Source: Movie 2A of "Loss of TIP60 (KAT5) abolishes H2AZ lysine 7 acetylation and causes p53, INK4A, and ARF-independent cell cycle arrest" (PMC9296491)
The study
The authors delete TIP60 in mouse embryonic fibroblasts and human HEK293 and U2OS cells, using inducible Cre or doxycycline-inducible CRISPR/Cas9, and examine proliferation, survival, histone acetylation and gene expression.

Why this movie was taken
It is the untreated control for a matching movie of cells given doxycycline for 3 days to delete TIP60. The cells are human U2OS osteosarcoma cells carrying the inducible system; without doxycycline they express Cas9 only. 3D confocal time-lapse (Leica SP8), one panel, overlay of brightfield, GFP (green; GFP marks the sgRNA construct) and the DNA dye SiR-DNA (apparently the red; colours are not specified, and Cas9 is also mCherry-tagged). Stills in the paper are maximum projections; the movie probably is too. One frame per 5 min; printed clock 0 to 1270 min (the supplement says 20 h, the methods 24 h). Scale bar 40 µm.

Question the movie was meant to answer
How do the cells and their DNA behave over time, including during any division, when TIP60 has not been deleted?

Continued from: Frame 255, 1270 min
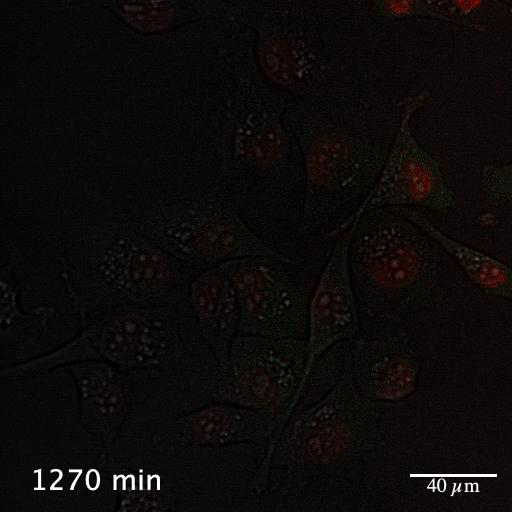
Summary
U2OS cells that should retain TIP60 alternate between motile, spread interphase and brief, rounded mitosis. Until about 200 min the cells followed in view only crawl, though one at the lower edge rounds and respreads between 130 and 165 min. From then to 1160 min, nine cells followed in view divide at separate times. Each rounds up, often within about 10 min, probably by losing adhesions and tightening its cortex. It condenses its chromosomes, usually gathers them into a plate, and separates two sets, typically 15 to 35 min after rounding. One bright-GFP cell with late-aligning chromosomes takes about 50 min and leaves a small body outside its main sets. The usual timing suggests prompt kinetochore attachment, checkpoint release and cohesin cleavage, though none of these is labelled. Daughters usually respread within about half an hour, their nuclei enlarging and regaining mottled chromatin as envelopes probably reform. Thin bridges persist between some, so abscission comes later. Several cells cropped at the edges also round and respread, and some of these probably divide. The four bright-GFP daughters, born by 260 and about 325 min, remain in interphase for about 15 to 17 h, as a roughly day-long cycle predicts. No cell followed in view visibly dies. The dimming at 1270 min is probably optical, not DNA loss.

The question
With TIP60 undeleted, the main DNA stays in single, mottled nuclei during interphase and separates into two at every division followed, without a lasting bridge, multipolar split or visible death. The 1020 to 1065 min and 1110 to 1160 min intervals show clean divisions best; above, 1120 min shows a plate and 535 min a finished division. The movie answers clearly for gross segregation and survival. It also suggests the baseline is not flawless: one followed division probably leaves a chromosome or fragment beside a daughter nucleus (255 to 335 min), and a probable daughter of a cropped division carries a separate stained body (455 to 535 min). It answers only partly for finer fidelity: 5-min sampling and limited depth, with some daughters briefly out of focus, could miss laggards, and no speck is identified. Few cells are followed, TIP60 itself is not measured, and only the treated movie can show what its loss changes.

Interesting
First, the two slowest mitoses are the two linked to extra stained bodies: the first bright cell, about 50 min with unaligned chromosomes until just before anaphase, and the right-edge cell, about 40 min from condensed chromosomes to furrow. In cancer cells, misaligned chromosomes can satisfy the checkpoint, missegregate without lagging and form micronuclei [PMC10082326], which fits the first case. Two cells prove nothing, and one was cropped. H2B, lamin and centromere labels, with faster imaging and lineage tracking, would test it.

Second, the leftmost bright daughter carries a speck for many hours. It lies about 8 µm from the nucleus until 475 min, touches or nearly touches it for about 8 h (535, 795 min), and is separate again from about 985 (1120 min). If it is one body, a simple nuclear bud is unlikely; a micronucleus, perhaps inherited from a mother that already had a speck at 0 min, or a vesicle carrying dye or mCherry remain. Confidence is low; the same labels would decide.

Third, nuclei of crowded or turning cells narrow or gain waists (1120 min), and some recover within about 15 min. I am fairly confident of reversible bending; its cause is a guess. Inhibiting myosin or depleting lamin A, with a DNA-damage reporter, would test the force and its cost. Granules, probably lysosomes, endosomes or lipid droplets around the centrosome, often sit in the nuclear notch (0, 535, 795 min); organelle markers and microtubule or dynein disruption could show whether they help shape it.

